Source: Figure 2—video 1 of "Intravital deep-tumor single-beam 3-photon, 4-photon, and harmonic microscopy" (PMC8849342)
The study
The authors test high-pulse-energy, 1 MHz infrared laser excitation ("highIR", 1300 or 1650-1700 nm) for deep microscopy of tumours, bone and brain, and examine how live cells tolerate it.

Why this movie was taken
It is part of the light-tolerance tests in living, anaesthetised mice. An intradermal tumour (11 days of growth; apparently B16F10 mouse melanoma, the line described as carrying the sensor) expresses the calcium sensor GCaMP6, brighter when calcium rises, shown in false colour from dark blue (low) to yellow-white (high). GCaMP is read out continuously at 910 nm, about 50 µm deep, while the same plane is scanned with 1300 nm highIR. The eight panels are recordings at the printed highIR pulse energy at the sample surface, 0.0 to 5.9 nJ. Baseline brightness varies with position and excitation conditions. # is the frame number, about 1.5 s per frame, up to 500 frames; some recordings are shorter. "OPA off": highIR source off. Arrowheads were added by the authors. Scale bar 50 µm.

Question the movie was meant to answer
Does the calcium signal or the appearance of the tissue differ over time between highIR pulse energies, and if so, where and when?

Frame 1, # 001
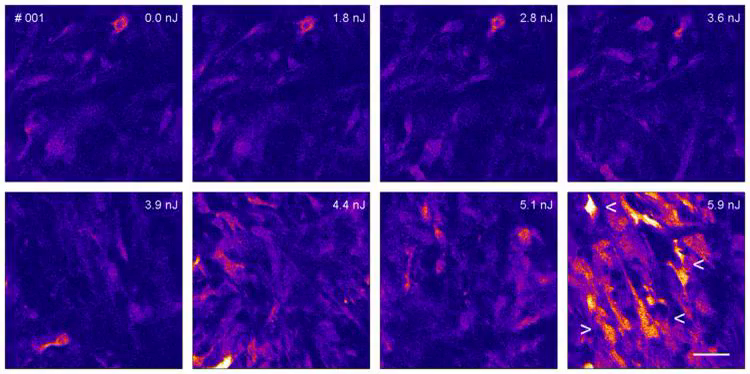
The tissue is a living melanoma in mouse skin, its cells packed as spindles and stellate bodies around dark gaps that are probably matrix, vessels or unlabelled host cells. GCaMP6 in the tumour cells brightens when calcium binds its calmodulin domain. Cells normally hold cytosolic calcium near 100 nM, against roughly millimolar outside, by pumping it out or into the ER; brief openings of ER or plasma-membrane channels then produce transients that fade over seconds to minutes. The experiment asks whether highIR pulses disturb this balance. Heating, reactive oxygen or ionisation that breaches membranes could let calcium in, and failure to pump it back out would signal injury.

At the start, most cells from 0.0 to 3.9 nJ are dim, consistent with resting calcium. Isolated cells are brighter, including one with a dark centre, probably a nucleus excluding the sensor, which recurs at 0.0, 1.8 and 2.8 nJ, so those recordings appear to share a field. That cell is bright even without highIR, so a bright cell alone is not evidence of damage. At 5.9 nJ many elongated cells are already bright, some near the top of the scale, yet they keep intact, tapered outlines. Sensor expression, position or excitation could explain this as well as raised calcium; only change over time within each field can separate them.

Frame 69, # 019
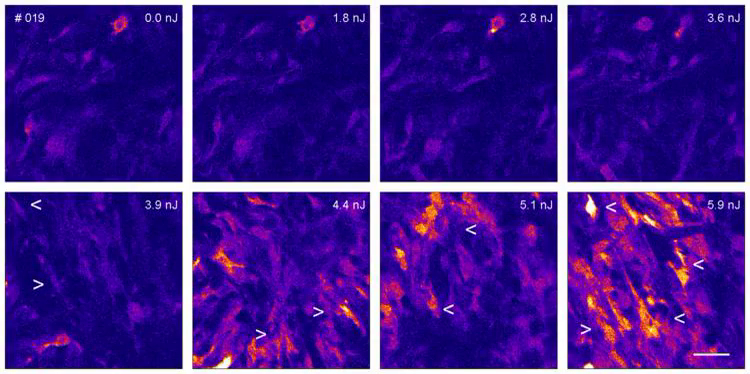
From about 4 nJ upward, selected tumour cells probably raise their calcium within seconds. At 5.1 nJ, cells that were dim or moderate at the start brighten strongly by # 003, about 3 s later, while a rounded cell across the same field barely changes. That argues against a general gain in signal and for a rise in calcium in particular cells. Between # 005 and # 007 the field jumps sideways by roughly 10 µm and much of the pattern changes, so the tissue moved and probably changed depth. Single cells cannot be followed safely across that step, but a bright group persists to # 019.

At 4.4 nJ the response is patchier: an elongated cell near the edge and cells along the lower border brighten by # 003 and stay raised for over 20 s. Such persistence suggests sustained entry, perhaps through stressed or leaky membranes, or slow clearance. At 3.9 nJ the response is fainter but present: two thin cells beside the arrowheads emerge from the background by # 003 and remain visible at # 019, so even this energy may disturb a few cells.

Cells from 0.0 to 3.6 nJ stay near baseline, except that one edge of the dark-centred cell at 2.8 nJ brightens to nearly twice its earlier level by # 017 to # 019, a local signal in one cell. At 5.9 nJ cells remain bright, with their starting cause still unresolved.

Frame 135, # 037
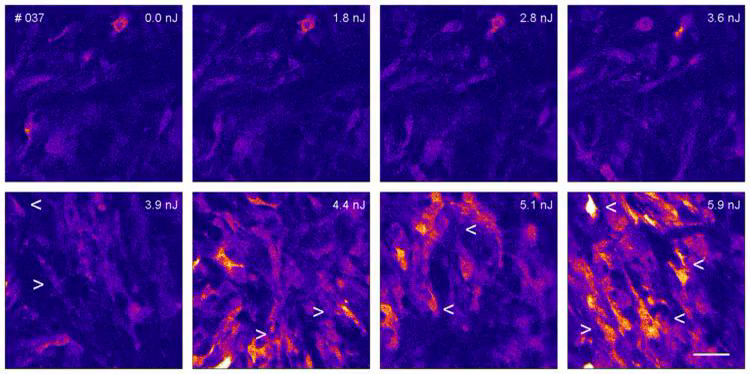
Melanoma cells are making brief calcium signals without highIR. At 0.0 nJ, a spindle cell brightens at one end from about # 027, peaks near # 031 to # 033 and is fading by # 037, while its neighbours stay dim. The hot spot on the edge of the dark-centred cell at 2.8 nJ lasts from about # 017 to # 025, some 15 s, and is back to baseline by # 029. Such local, reversible rises suggest channel opening followed by pump clearance, so one flashing cell at low energy is not a sign of injury.

At 3.9 nJ, the bright lower cell dims from about # 017, probably through calcium clearance. Over the same time a group of elongated cells elsewhere in the field becomes slightly clearer, which could be the start of a calcium rise or a small change in focal plane.

At 4.4 and 5.9 nJ, the bright cells mostly persist without a spreading wave, so any raised calcium is sustained; at 4.4 nJ the lower cells even brighten a little further. At 5.1 nJ, the upper cluster dims by # 021 while the cells beside the dark gap become clearer. The field no longer moves sideways, so this is calcium change or slow focal drift rather than lateral movement. There is still no visible blebbing or lysis.

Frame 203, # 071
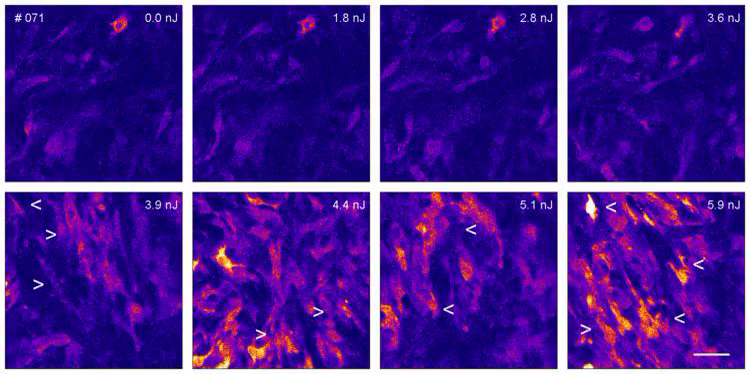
Tumour cells at 3.9 nJ are probably undergoing a slow, shared calcium rise. A column of adjacent elongated cells is only slightly brighter by # 049 to # 051, then clearly brighter by # 071, while cells on the opposite side of the dark gap stay dim. Their outlines hold position, which favours rising calcium over sideways movement, though a small focal drift could add to it. A build-up over tens of seconds suggests influx gradually outpacing pumping, perhaps as heat or other light-induced stress accumulates. It differs from the faint rise in the two thin cells at the start, which came within seconds.

At 4.4 nJ, the cell beside the right-hand arrowhead dims while cells along the lower left and a stellate cell brighten, so calcium may be recovering in some cells and rising in others. Signals at 5.1 and 5.9 nJ largely persist, slightly weaker in many cells, although the cell beside the gap at 5.1 nJ keeps climbing.

Without highIR, the spindle cell brightens at its other end from # 041, peaks near # 043 to # 045 and settles by # 049. The first end is still raised while this happens, about 15 to 20 s after its own peak. This could be a second local release site or a signal that reached the far end slowly; the shaft between them shows no clear travelling front.

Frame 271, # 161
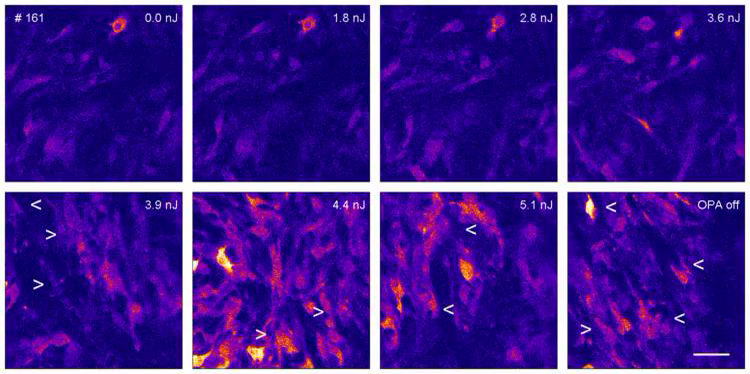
At 5.9 nJ, much of the tumour cells' brightness depended on highIR itself. The source stops partway through the scan of # 121: cells scanned before that moment keep full brightness, while cells scanned after it in the same image are already at the lower level, which then holds to # 161. Roughly half of the signal above background is lost. Clearing calcium cannot explain so sharp an edge: calcium transients seen with GCaMP6f in cultured cells take seconds to decay (half-time about 9 s after ATP; PMC5138832). GCaMP excited by three photons at 1300 nm is the likely source of the lost emission. This weakens bright fields at high energy as evidence of raised calcium. The cell at the upper left stays very bright, from high calcium or strong sensor expression.

Before shutdown, two pinpoint spots marked by open triangles stand out from about # 091; the upper one is faint at # 051 to # 071 and the lower appears near # 081. By # 121 several unmarked points have joined them. In that image the upper spots are still bright while the lower marked one, scanned after the cut, is gone. They are therefore focal highIR-driven emission, probably from early local damage; cell outlines remain intact.

At 3.6 nJ, a thin spindle cell brightens modestly by # 101, dims by # 131 and recovers by # 141, resembling repeated calcium signalling. At 3.9 nJ the column keeps brightening to about # 081 to # 121, then partly weakens by # 161. At 5.1 nJ, the cell beside the gap brightens as the upper arc fades, a cell-specific change.

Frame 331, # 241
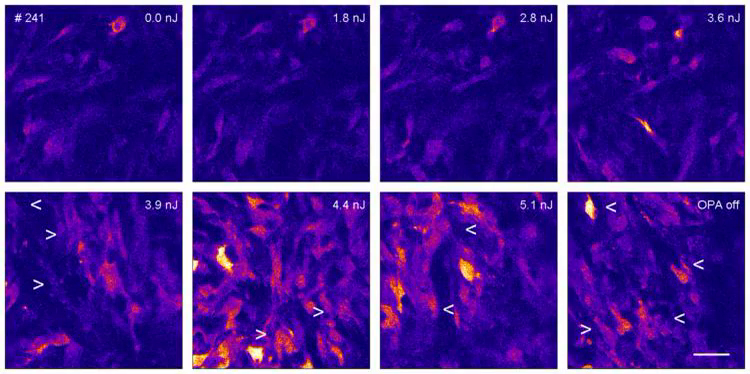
At 5.1 nJ, selected melanoma cells are probably accumulating calcium over the roughly two minutes of this interval. The cell beside the dark gap continues its gradual climb into the upper part of the scale while keeping its oval outline, and the group at the opposite edge of the field also brightens, mostly late. Constant highIR-driven emission would not produce such a rise. Slow influx outpacing pumping would; the tissue shows no sideways shift, though slow focal drift may contribute. None of these cells visibly blebs or bursts. A pinpoint begins to show in the upper arc by about # 231 to # 241, much like the early spots at 5.9 nJ.

At 3.6 nJ, the thin spindle cell brightens again from about # 181 and stays bright to # 241, so its earlier flicker now looks more like the start of a sustained rise. It is not alone: an elongated cell and a small rounded cell nearby have also become brighter than they were at # 071, while the tissue around them has not changed. That may be a weak shared calcium response, or cells coming into focus; no cell did this at 0.0 nJ. At 3.9 nJ, the lower cell flares at # 181 and drops by # 191, so it can still clear calcium. It then climbs slowly, nearly regaining the flare level by # 241, which suggests influx is again gaining on pumping.

The 4.4 nJ field is largely stable. With the source off at 5.9 nJ, the very bright cell persists without highIR, so three-photon emission cannot explain it.

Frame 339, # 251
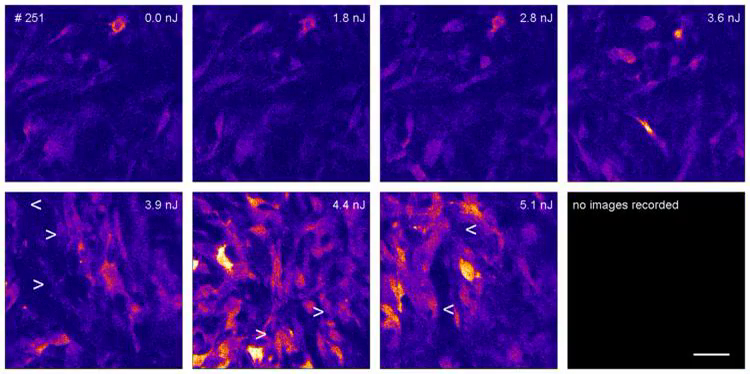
The melanoma cells hold their calcium levels over these 15 s or so, with no new cell-wide transient or spreading wave in the seven continuing recordings. At 5.1 nJ, the cell beside the dark gap stays in the upper part of the scale and barely climbs further, so influx and pumping may be reaching a new balance at high calcium, although a nearly saturated sensor could hide a further rise. The pinpoint in the upper arc of that field sharpens to near the top of the scale in one image, a local change unlike a cell filling with calcium. At 3.6 nJ the thin spindle cell and the two other raised cells stay bright.

The recording made at 5.9 nJ ends here, so the blank field says nothing about cell death. Through its last images, about three minutes after highIR stopped, cells kept their tapered outlines and their signal. Gross membrane rupture would probably have let the sensor leak out, so early lysis looks unlikely in this plane. The very bright cell had not recovered, but whether it was calcium-loaded or strongly expressing remains unresolved, and later injury cannot be judged.

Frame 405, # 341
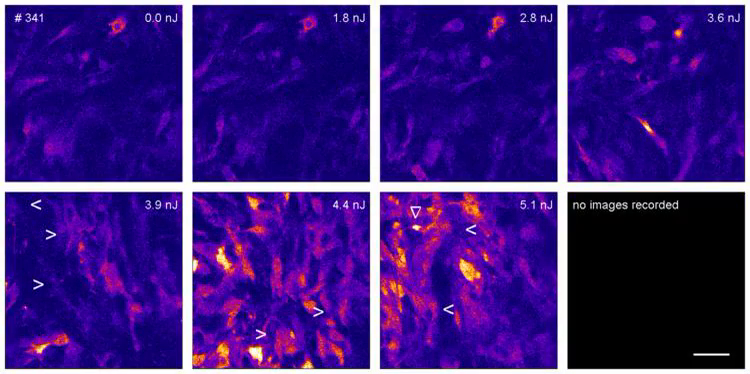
At 5.1 nJ, the tumour is developing a focal lesion-like spot, not a general calcium overload. The pinpoint already visible at # 251 grows steadily, covering about four times the area by # 341 that it did at # 281, while the calcium-high oval cell beside the gap stays steady and intact. A calcium wave would spread and fade, so this fixed, growing spot more likely marks local highIR-driven emission from altered material. Melanin or debris absorbing light could seed it, but that is a guess. Similar spots appeared earlier at 5.9 nJ, consistent with damage that builds faster at higher energy. The horizontal band at # 281 is a readout interruption, as the tissue reappears unchanged.

At 3.9 nJ, the large spindle cell of the column brightens to a peak near # 281 to # 301, then falls well back by # 341, so a second rise in these cells has again cleared. The lower cell does the opposite, climbing further to # 341. Neighbours in one field therefore handle calcium differently, which a change in illumination would not produce.

At 4.4 nJ, a compact cell on the left of the right-hand arrowhead brightens by about # 281 to # 301 and stays partly raised. It is a different cell from the elongated one to the right of the arrowhead that responded at the start, which has dimmed and does not recover its brightness. From 0.0 to 2.8 nJ, calcium remains largely stable; at 3.6 nJ the raised cells stay raised.

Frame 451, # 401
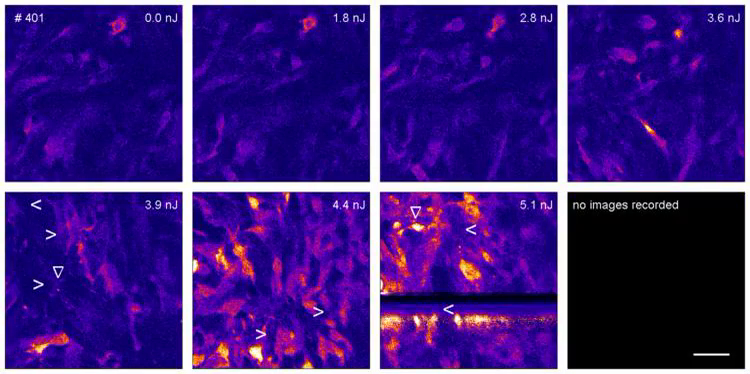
Focal damage, rather than calcium overload, is now probably multiplying in the tumour at 5.1 nJ. The marked spot is larger and near the top of the scale, and new points appear: a short row above the oval calcium-high cell by # 381, fixed through # 401, and a very bright structure at the tissue edge by # 391. The oval cell stays bright and intact, so these sites are not triggering a visible calcium wave or lysis nearby. Readout drops out at # 371 and # 401, the latter just below the edge structure. I called the earlier band a simple interruption; intense emission from such sites overloading the detector is a plausible cause, but a guess.

At 3.9 nJ, the tissue gains a faint pinpoint by # 391, about 10 min in, later than at 5.9 and 5.1 nJ. No marked spot appears at 4.4 nJ, so local absorbers or chance probably matter alongside energy. From 0.0 to 3.6 nJ, cells keep largely stable calcium and no comparable spots emerge.

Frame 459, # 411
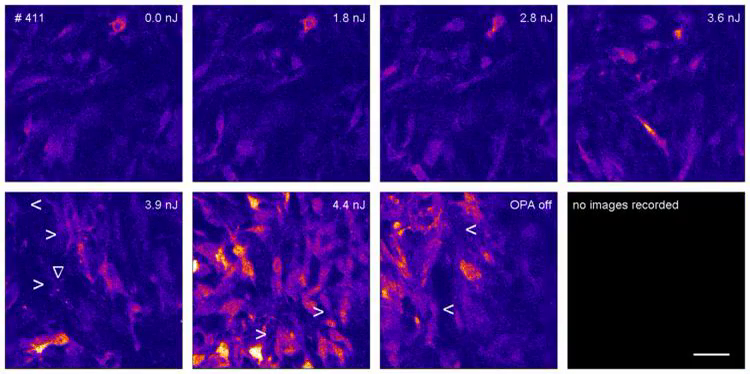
At 5.1 nJ, switching off highIR separates the tumour cells' own sensor signal from emission that the source was driving. The marked spot, the short row of points and the glare at the tissue edge all disappear, while the GCaMP-bright arc that carried the spot remains at a moderate level. This fits focal highIR-driven emission from altered material rather than calcium stores emptying at several sites at once. The readout is also uninterrupted again, which supports detector overload from such sites, though one image cannot prove it.

Most cells dim together, as they did at 5.9 nJ, so three-photon GCaMP emission probably added to their brightness. The oval cell beside the gap dims too but still outshines its neighbours and keeps its outline. With its earlier climb under highIR, that supports genuinely raised calcium that has not cleared. The loss of the spots is not repair: any altered material may still be there, unseen.

From 0.0 to 4.4 nJ, cells show no clear new calcium response.

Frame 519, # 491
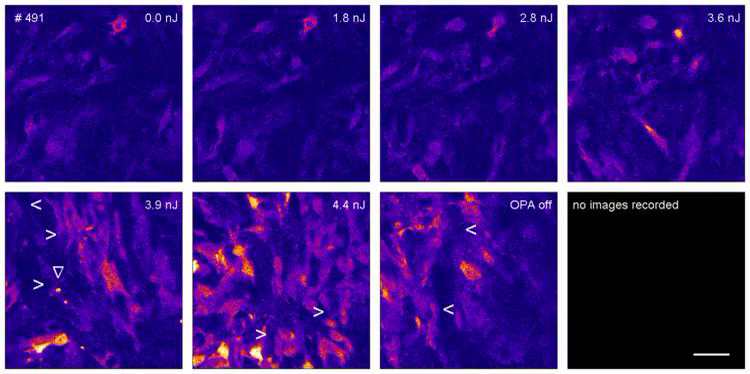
Focal damage is probably now building in the tumour at 3.9 nJ, after about 12 min. The faint pinpoint beside the dark gap strengthens from # 421, steps up sharply near # 451 and is near the top of the scale by # 491. A second point just below it is clear by # 441, and a third, near the process of the lower cell, by # 461. All stay fixed, unlike a calcium wave, and resemble the spots at 5.1 nJ that vanished with highIR off, so local altered material is again the likely source. The first two lie along the course of the thin cell that showed up at the first arrowhead early on, so that cell may be the one being damaged. Their late start fits slower accumulation at lower energy.

Across the gap, the large spindle cell also brightens gradually, with its outline intact. This suggests influx again slightly outpacing pumping, but elongated cells above it also become clearer, so focal drift may contribute. The lower cell stays at its highest level of the recording, so its long climb has not cleared. No signal visibly spreads to these cells from the spots.

In the 5.1 nJ recording, the oval cell remains bright about two minutes after shutdown: its calcium, if raised, has not recovered. From 0.0 to 2.8 nJ, cells stay stable; at 3.6 nJ, the spindle cell's signal persists, slightly weaker, without comparable spots.

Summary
Melanoma cells keep cytosolic calcium low by pumping it out or into the ER, and GCaMP reports brief channel openings. Without highIR, one spindle cell signalled at one end and, while that end was still raised, at the other (# 027 to # 049, about 40 to 75 s); its neighbours stayed quiet. Cells from 0.0 to 2.8 nJ remained largely stable for 12 min, with brief single-cell signals. At 3.6 nJ, one spindle cell rose from about # 101 and stayed bright from # 181 (4.5 min), and two other cells rose more weakly. From 3.9 nJ, more cells changed: some within seconds, some over minutes. The 3.9 nJ column rose and fell more than once, while the oval cell at 5.1 nJ climbed from about # 007 to # 261 (6.5 min) and stayed high. Pinpoint spots, probably altered material emitting under highIR, stood out at 5.9 nJ by # 091 (2.3 min), at 5.1 nJ by # 251 (6.3 min) and at 3.9 nJ from # 391 (10 min). At 5.1 and 5.9 nJ, they vanished when the source was switched off. No spreading calcium wave, blebbing or lysis was visible.

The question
Partly. Calcium signal and tissue appearance do differ over time. Cells at 0.0 to 2.8 nJ are similar across # 001 to # 491, and 3.6 nJ shows slow rises in a few cells. At 3.9 nJ and above, more cells change: two thin cells at 3.9 nJ and groups at 4.4 and 5.1 nJ by # 003, and the 3.9 nJ column by # 071. Focal spots appear sooner at higher energy (# 091, # 251, # 391), except that none was marked at 4.4 nJ, where a pair of points present from # 001 faded by # 101. At 5.9 nJ the source stopped partway through the scan of # 121, and the signal dropped at once from there on. With the similar step at 5.1 nJ by # 411, this shows that highIR itself supplied roughly 40 to 50% of the signal above background, so intensity alone cannot measure calcium. The 0.0 to 2.8 nJ recordings share one field, and each begins where the last ended; 3.6 nJ appears to continue it at a shifted focus. Its late rises could therefore reflect cumulative exposure or focal drift. The higher energies use other fields. With one recording per energy, the movie suggests a threshold near 3.6 to 3.9 nJ but cannot fix it.

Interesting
1. The spindle cell at 0.0 nJ brightens at one end and then, about 15 s later, at the other while the first is still raised. These may be separate calcium microdomains or a slow signal along the cell, perhaps tied to protrusion or matrix contact: in melanoma, calcium oscillations driven by store-operated entry support invadopodium assembly (PMC4991353). I am confident of the events but not of their role. Faster imaging with a red calcium sensor and a membrane marker, with or without blockers of store release or entry, would test this.

2. The oval cell at 5.1 nJ still outshines its neighbours about two minutes after shutdown, yet stays intact and triggers no visible wave. It lost about the same share of its signal at shutdown as other cells, so its extra brightness is not extra highIR emission. It may tolerate a high calcium level, or pumping may have failed. I am moderately confident that its calcium rose. A ratiometric sensor, a death dye and imaging over the following day would tell survival from delayed death.

3. Spots stay fixed and multiply at 5.9, 5.1 and 3.9 nJ. At 3.9 nJ there are three, the first two along a thin cell that had brightened at the start, which hints that early calcium change and later damage may share a site; one case cannot show it. Local absorbers such as melanin may seed them; this is a guess. Comparing pigmented with melanin-deficient tumours, with spectral imaging and later histology, would test it.

